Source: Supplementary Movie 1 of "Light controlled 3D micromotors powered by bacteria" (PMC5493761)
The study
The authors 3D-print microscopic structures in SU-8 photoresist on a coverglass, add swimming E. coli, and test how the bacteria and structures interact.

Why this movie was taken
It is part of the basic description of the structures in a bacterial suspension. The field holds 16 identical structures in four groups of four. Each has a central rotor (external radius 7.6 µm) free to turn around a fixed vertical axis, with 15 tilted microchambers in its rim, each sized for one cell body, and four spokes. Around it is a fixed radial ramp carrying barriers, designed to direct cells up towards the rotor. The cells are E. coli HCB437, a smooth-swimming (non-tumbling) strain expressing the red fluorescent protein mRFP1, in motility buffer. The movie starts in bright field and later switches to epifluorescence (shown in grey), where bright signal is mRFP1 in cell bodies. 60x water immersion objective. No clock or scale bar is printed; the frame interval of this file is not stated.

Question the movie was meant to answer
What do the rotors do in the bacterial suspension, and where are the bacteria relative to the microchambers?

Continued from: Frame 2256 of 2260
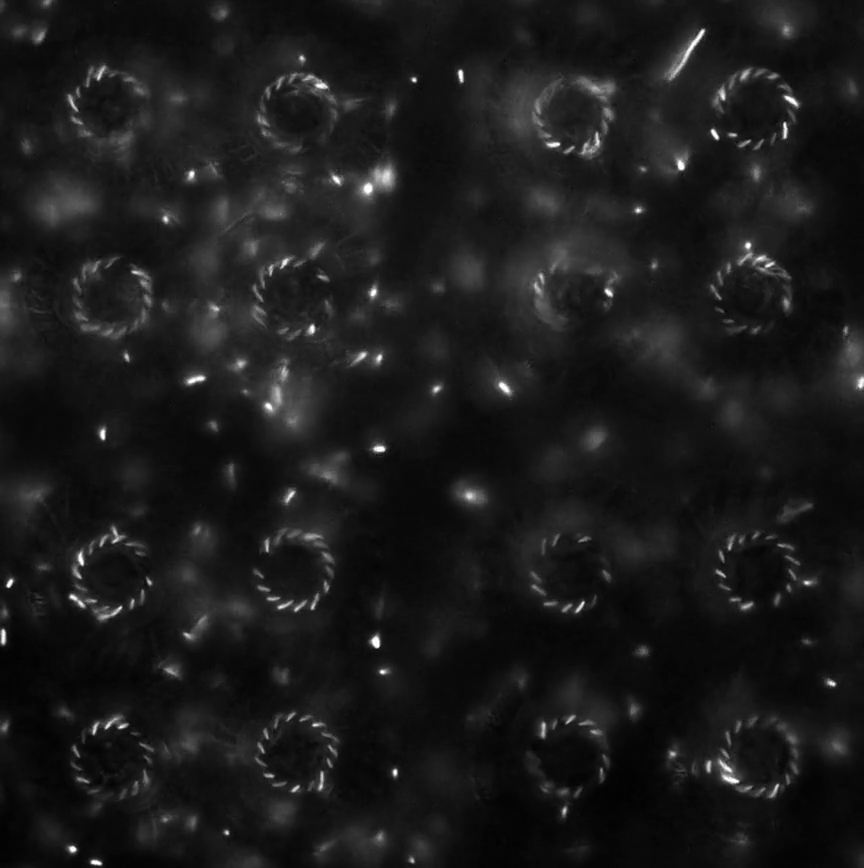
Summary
Smooth-swimming *E. coli* act as the motors: each cell body sits in a tilted microchamber, and its flagella, unlabelled here, presumably keep pushing it inward, so the tilt turns part of every thrust into torque of one sign. No clock is given, so times are frame numbers. Throughout the movie all 16 rotors turn counterclockwise as viewed, without a stall or reversal, at about 2.2 degrees per frame in bright field (frames 1 to 1161; 140 to 185 frames per turn) and about 2.05 in fluorescence, easing to 2.0 at the end. The file covers about 12 to 16 turns of each rotor. Most rotors wobble with a tilt that keeps the same angle to their spokes turn after turn. From frame 1165, mRFP1 shows slanted bodies around all 16 rims, filling about nine in ten of the 240 chambers. Most of these cells stay in their chambers for the rest of the movie, about six turns; five clear departures and one probable entry were found. Cells were loaded before the movie began, as filling itself was not seen. Other cells visited occupied rims and left, while the surrounding suspension stayed dilute.

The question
The movie answers both parts clearly. The rotors spin steadily and independently in one direction, with average speeds that differ between rotors by about 8% (standard deviation). Their rims move at about 0.29 µm per frame, roughly three quarters of the median speed of the actively swimming free rods. Speeds per second cannot be given without a frame interval. The bacteria sit in the chambers, one body per position with a shared slant, inner end leading in the direction of turning: several rotors carry all 15, the emptiest about 11, though some sectors are too defocused to count. Fuller rotors were not clearly faster in this small sample. That cells drive the rotation is strongly suggested, but no cell-free or non-motile control is shown, and head-first posture is inferred. Cells confined beneath symmetric discs can also turn them through the torque of their flagella, without pushing (PMC13086583), so thrust may not be the only contribution.

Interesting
1. Trapped cells rarely leave: five departures, in five different rotors, among some 215 residents over about 1,090 frames. Smooth swimmers without motor switching can nevertheless reverse by rolling the bundle to the other end (PMC7326100), which may explain the exits. The departures are clear, their cause is not. Labelling flagella and recording the exits at high frame rate would test it; two fluorescent strains would measure replacement.

2. Wobble is locked to each rotor. In the upper right group's lower left rotor it changed twice, appearing near frame 400 and steepening near frame 1640, while the run of empty chambers seen in fluorescence stayed in place. Uneven loading, a printing flaw or a shift on the axis could each do this; the near-constant tilt of most other rotors makes a structural part likely. Observing the same rotors before cells are added, and after refilling, would separate these.

3. Filamentous cells coexist with normal ones, and one about 12 µm long advances more than three rotor radii late in the movie. They probably failed to divide, perhaps from stress or mRFP1 expression, and are too long for the chambers. Filamentation is fairly certain, its cause unknown. Membrane and DNA stains, and a strain without mRFP1, would test it.

